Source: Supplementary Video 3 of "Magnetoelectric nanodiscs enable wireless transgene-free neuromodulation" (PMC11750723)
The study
The authors made layered nanodiscs (Fe3O4–CoFe2O4–BaTiO3, about 250 nm wide) designed to convert magnetic fields into electric potentials, and tested them on cultured neurons and in mice.

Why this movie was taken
It belongs to tests of stimulation duration and spacing. Primary rat hippocampal neurons, cultured on glass, express the calcium indicator GCaMP6s (green, brighter when calcium rises; in the standard protocol under the neuronal hSyn promoter) and have nanodiscs on their surfaces. The field combines a constant 220 mT offset with a 10 mT, 150 Hz alternating field, applied in 2 s epochs. Epochs are separated by 120, 90, 60, 30 and 10 s, each sequence repeated three times. Single panel, opening with a title card; the printed clock, apparently min:s, reads 16:58 at the end. The caption says real time; the methods give 1 frame per second for calcium imaging. Nanodisc density and scale are not stated for this movie.

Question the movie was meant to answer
Does GCaMP6s fluorescence in these neurons change with 2 s field epochs, and does the interval between epochs matter?

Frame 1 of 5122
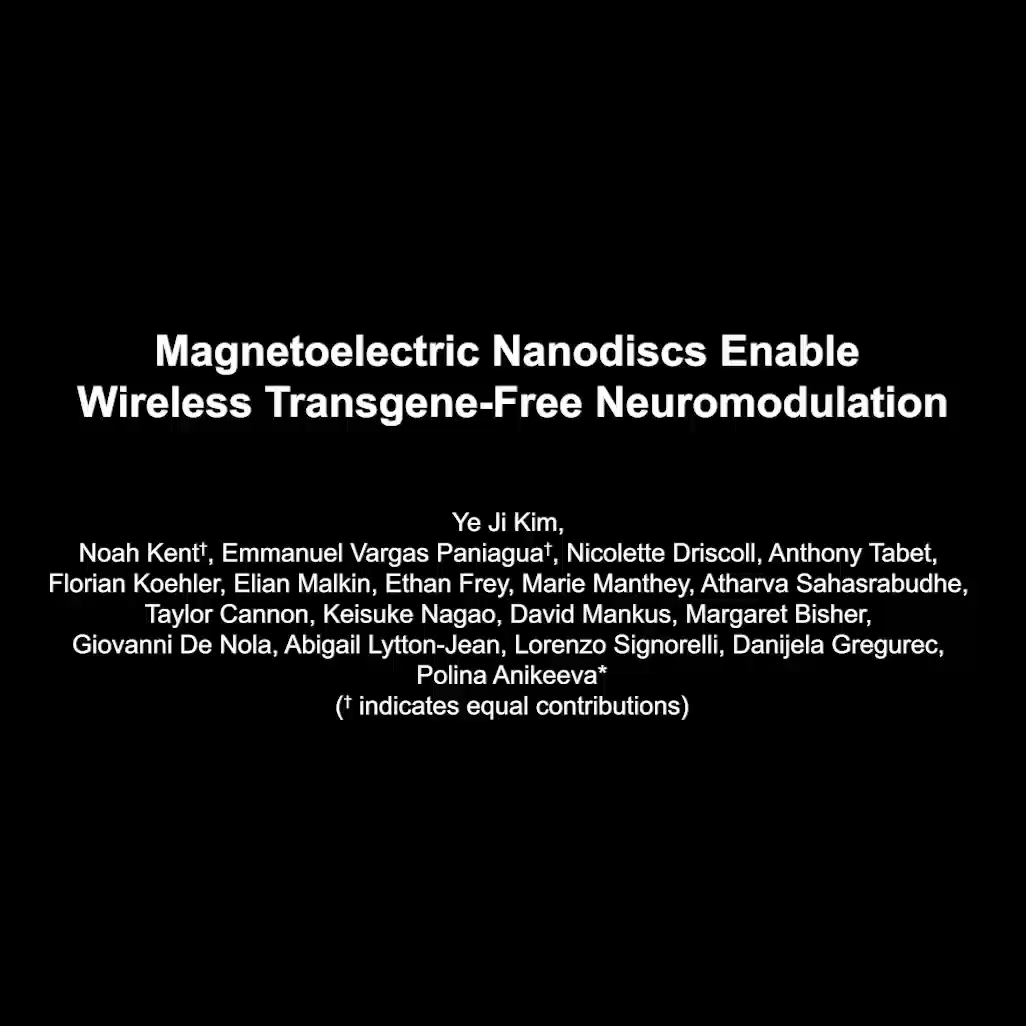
The system is a network of rat hippocampal neurons grown on glass, with magnetoelectric nanodiscs resting on their membranes. Such neurons normally hold a negative resting potential. When depolarisation reaches threshold, voltage-gated sodium channels fire a spike, voltage-gated calcium channels open, and synapses can pass the excitation on. Calcium entering the cytosol binds the calmodulin part of GCaMP6s and brightens it; pumps and exchangers then clear the calcium. Because GCaMP6s decays over seconds, it reports bursts and summed activity better than single spikes.

In the proposed mechanism, the field strains the discs' magnetic layers, and the barium titanate shell turns that strain into a local potential that could depolarise the adjacent membrane. Repeating 2 s epochs at intervals shrinking from 120 to 10 s asks whether neurons respond each time, and whether channel recovery, calcium clearance and synaptic resources keep pace. Cultured hippocampal networks also burst spontaneously, so timing and repeatability will matter, and brightening alone would not separate direct depolarisation from synaptic recruitment.

The neurons' state is still unknown: this frame is only a title card, with no cells or baseline fluorescence, and its claim of neuromodulation is not evidence from the recording.

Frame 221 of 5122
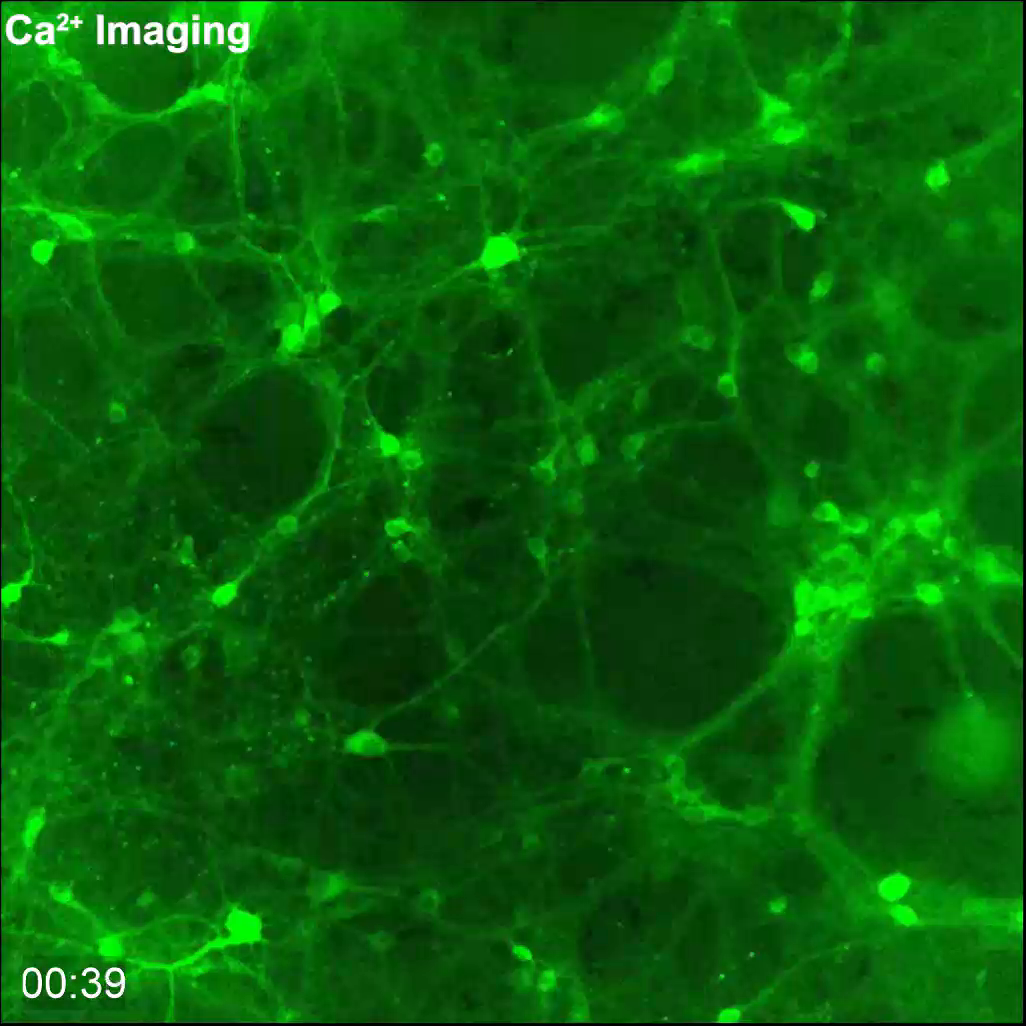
The network enters the recording still clearing calcium from an earlier burst, rests, and then fires together as the field comes on. At 00:01 GCaMP6s already fills the lower-left neuron's dendrites and the left-margin and upper-left somata, and it fades over about 10 s, so these neurons can burst before any marked epoch.

The 150 Hz field is marked ON at 00:30 with the cells still at baseline. By 00:32 the dense soma cluster, several smaller groups and their branching dendrites are bright, lifting the whole field about 27% above its resting level, and they stay bright to 00:35. Calcium rising through whole arbors suggests spikes invading the dendrites and opening voltage-gated calcium channels, probably with synaptic input adding NMDA-receptor calcium.

The response is patchy. Uneven disc contact, excitability or connectivity could explain this, though the brightest resting soma is already near display saturation and could not show a rise. By 00:39 most dendrites have dimmed, while the lower-left neuron and several left-side somata still hold calcium. One epoch with a latency of about 2 s or less fits field-evoked firing but cannot exclude a coincident spontaneous burst.

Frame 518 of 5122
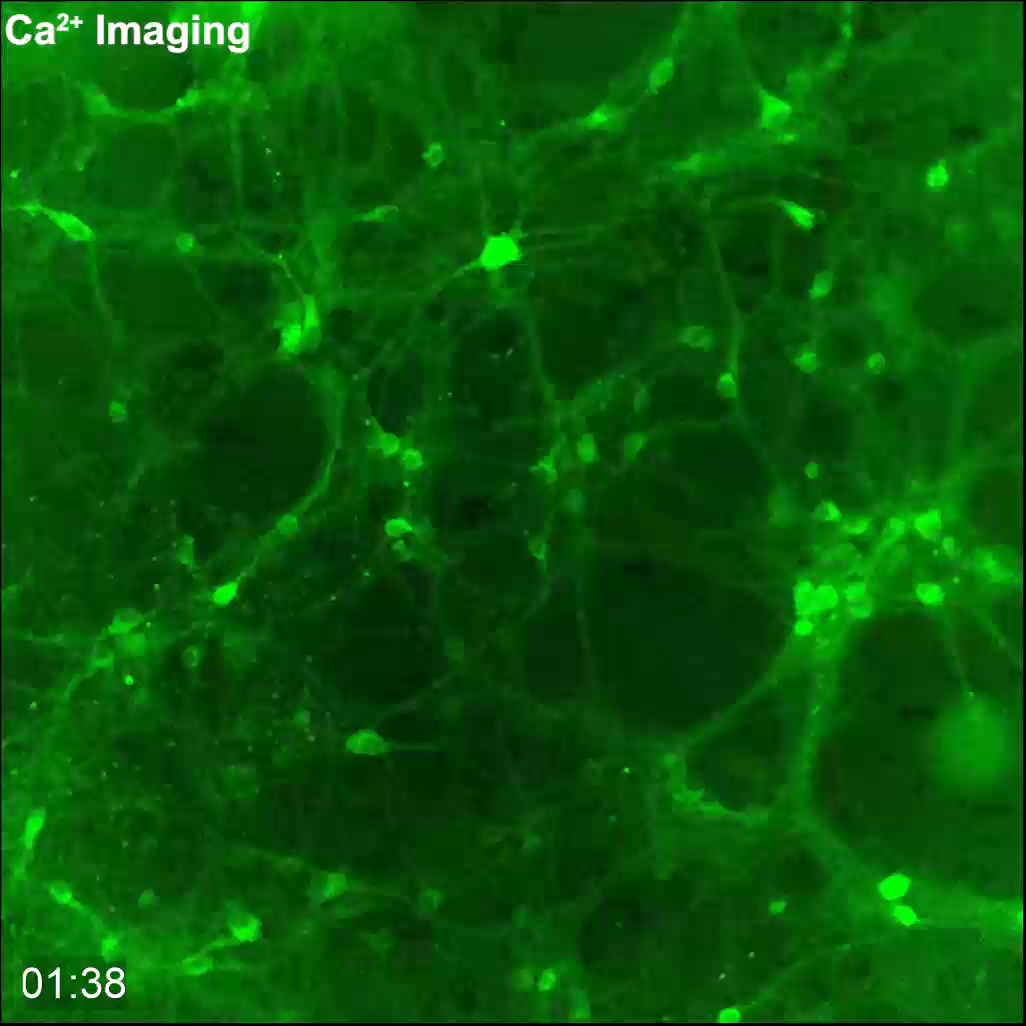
The network recovers and stays quiet through the first minute of the long field-off interval. At 00:39 several neurons still held substantial calcium, including somata at the left margin and a neuron at the lower left whose dendrites were also lit. By 00:50 most of that signal is gone, and two left-side somata have faded almost into the background. Their slower recovery could mean a larger calcium load, firing that outlasted the epoch, or weaker extrusion, with GCaMP6s's own slow decay stretching the tail.

Cells that nearly vanish at rest evidently have low resting calcium or little indicator, and so a wide range for reporting activity. Somata that stay bright throughout, as in the dense cluster, probably express more indicator or have higher resting calcium.

From 00:50 to 01:38 no network-wide burst occurs; only one small neuron below the centre, with a thin ascending process, fires by itself near 01:24. This quiet modestly favours a field-linked first response.

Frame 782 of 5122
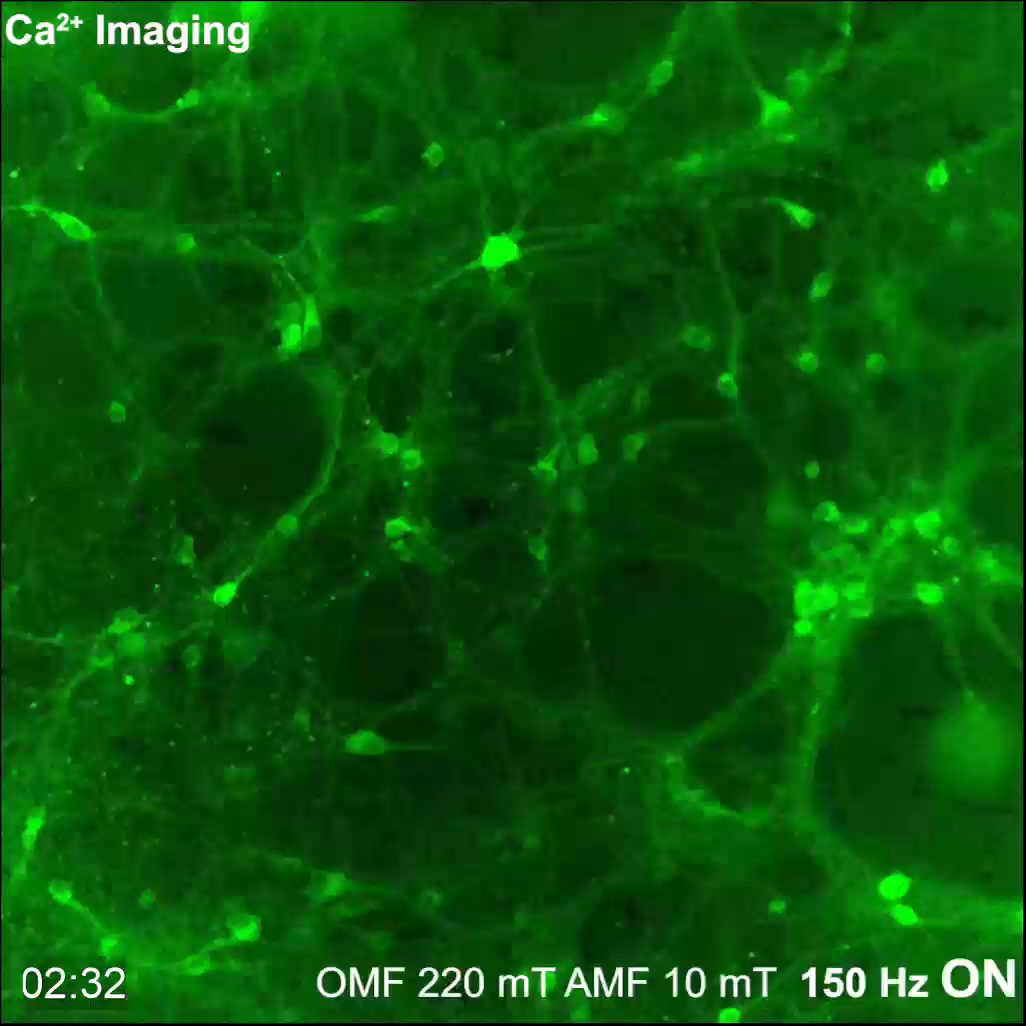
The network fires a broad burst with no field marked, then one neuron fires alone. At 01:40 the left-margin neuron begins to brighten, and by 01:42, about 72 s after the first ON, GCaMP6s fills the lower-left neuron, the left-of-centre and upper-left arbors, the dense cluster and its lower processes. The whole field rises about 21%, close to the 27% of the first epoch, and most dendritic calcium clears by 01:45, with somata slower. Recurrent excitation probably ignited it, with the left-margin neuron among the first recruited. This burst weakens the link between the first response and the field.

At 01:53 one neuron in the paired somata lights through its whole branching arbor while most neighbours stay at baseline, and it has dimmed considerably by 01:56. Calcium filling a single cell suggests a spike burst invading its dendrites without enough synaptic drive to recruit the rest.

The network is quiet from about 02:05 to 02:30. At 02:32, 122 s after the first ON, the field is marked ON but no neuron has clearly brightened, so this probably catches the epoch's onset.

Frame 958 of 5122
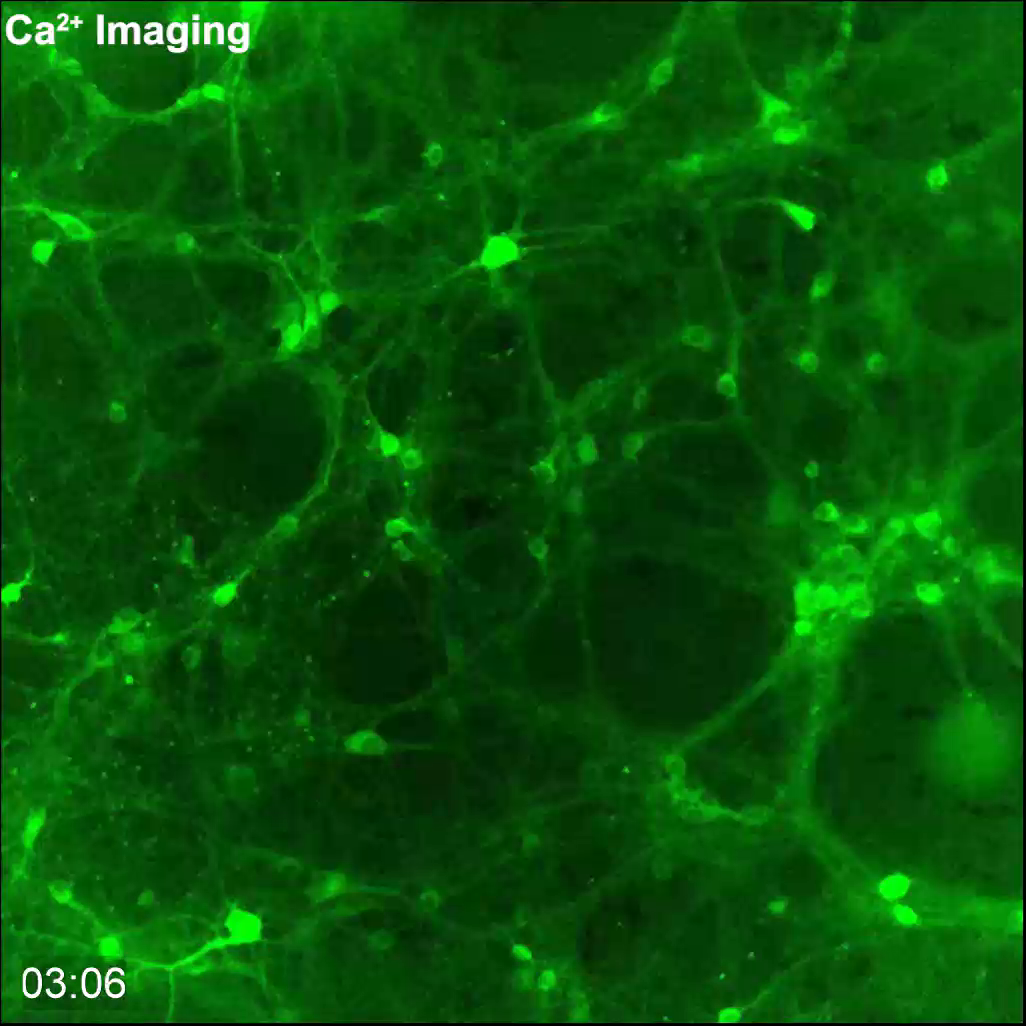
The network responds to the second epoch within seconds, then fires again with no field marked. At 02:34, with the field still ON, GCaMP6s rises in the left-margin, left-of-centre and lower-left neurons. By 02:36 it fills whole arbors along the left side, the dense cluster and its processes, about 25% above rest across the field. Most dendrites have dimmed by 02:38 and the network is near baseline by 02:50, so calcium clears within seconds. A second response 120 s after the first, again starting from quiet, strengthens the link to the field.

At 03:01 the left-margin, lower-left and left-of-centre neurons brighten again, and at 03:03 the burst spreads to the upper-left arbors, the soma beside the paired somata and the cluster, reaching about 18%. By 03:06 mainly somata remain bright as they clear calcium. Early cells and their followers differ by only about 2 s, which fits recurrent synaptic recruitment. Much the same cells take part with and without a marked field, so multi-neuron firing alone does not prove stimulation.

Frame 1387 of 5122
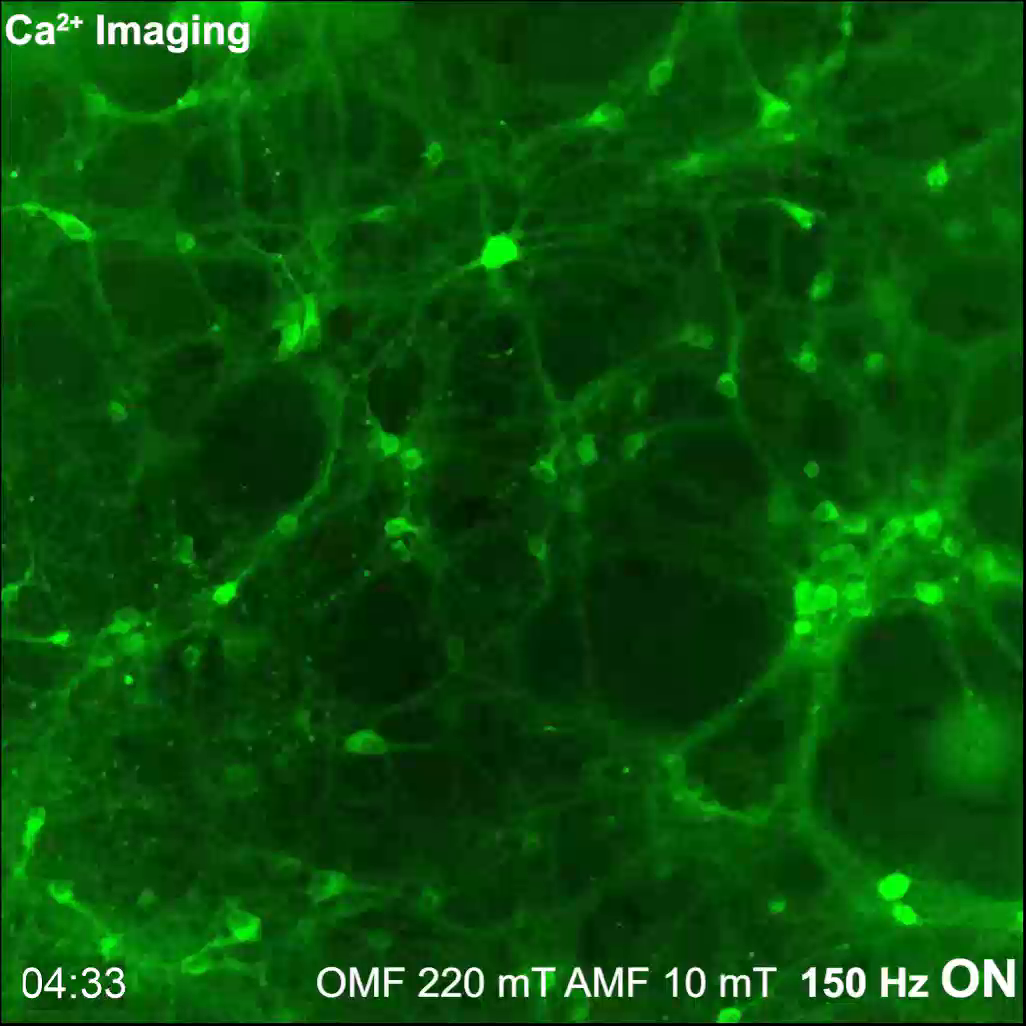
The network falls quiet again, then enters its third epoch with almost no response yet. By 03:21 the spontaneous activity has ended: GCaMP6s has dimmed in the lower-left neuron and its dendrites, and the left-margin neuron, the upper-left soma and the soma beside the pair have almost vanished, so calcium was cleared within about 15 s. No network-wide burst occurs from 03:21 to 04:31, giving channels and synapses more than a minute of rest.

At 04:33, about 120 s after the second ON, the field is on again. The dense cluster and central neurons remain near baseline, but the left-margin neuron and its neurites, with a short process just below, brighten slightly. This probably catches the start of the epoch, with calcium rising first in an easily excited cell. Because that neuron also fires without the field, its rise alone could be coincidental, so the third response is still undecided.

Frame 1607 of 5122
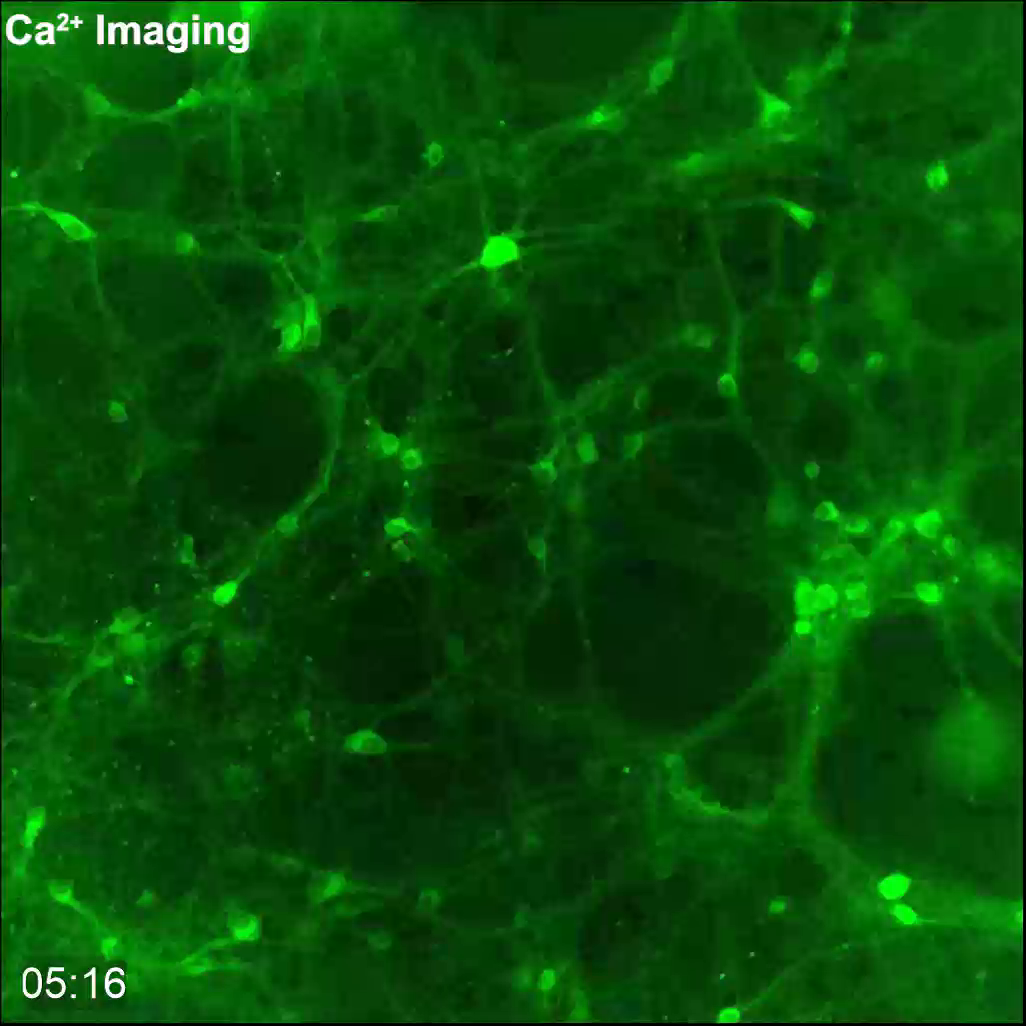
The network answers the third epoch with a full, brief burst and then rests. At 04:35, about 2 s after the field was first seen ON, GCaMP6s fills the dense cluster and its lower processes, the left-of-centre and upper-left arbors, and the lower-left and left-margin neurons, raising the whole field about 27%. The slight rise in the left-margin neuron at 04:33 was therefore the leading edge of this response. Three epochs at 120 s spacing have each been followed by a burst of similar size, which suggests that channels and synapses recover fully between them.

Dendritic calcium falls by about two thirds within 2 s. By 04:40 the cluster and most central neurons are near baseline, while the lower-left neuron and the left-side somata are still bright. Much the same cells stayed lit at 00:39, so their long tail recurs, probably from a larger calcium load or firing that outlasts the epoch.

By 04:47 these cells have largely cleared their calcium, and no further burst appears through 05:16.

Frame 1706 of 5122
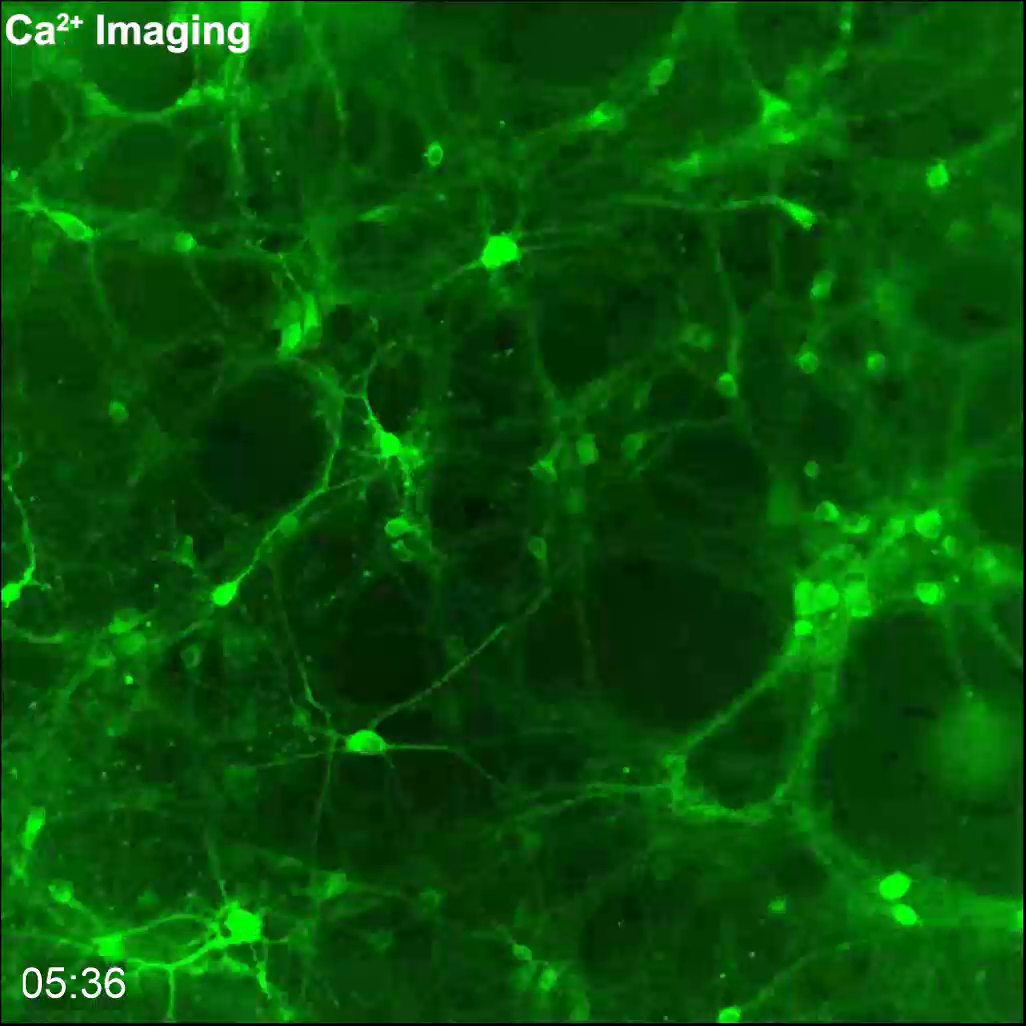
The network now fires a large synchronous burst that looks spontaneous. Starting at 05:18 and peaking at 05:20, about 47 s after the third ON and with no field marked, GCaMP6s surges in the dense cluster and in the lower-left, left-margin and left-of-centre neurons, then in the paired somata and upper-left arbors. Its size, about 26% above rest, matches the field-associated bursts. This probably reflects recurrent excitation igniting once synapses had recovered. Dendritic calcium falls sharply by 05:23 and is near baseline by 05:27. Such a burst weakens the inference from the first three field-associated responses.

At 05:30 two neighbouring neurons with intertwined processes, both unresponsive at 05:20, light through their whole arbors, together with a small soma near the upper left, while the burst participants stay quiet. Their calcium is still high at 05:32 and declines through 05:34 and 05:36. Joint activation suggests shared input or direct coupling, and sitting out the burst suggests they belong to a different subcircuit, perhaps inhibitory, though nothing here identifies their type.

By 05:36 the lower-left, left-margin and left-of-centre neurons rise again, without full network recruitment yet.

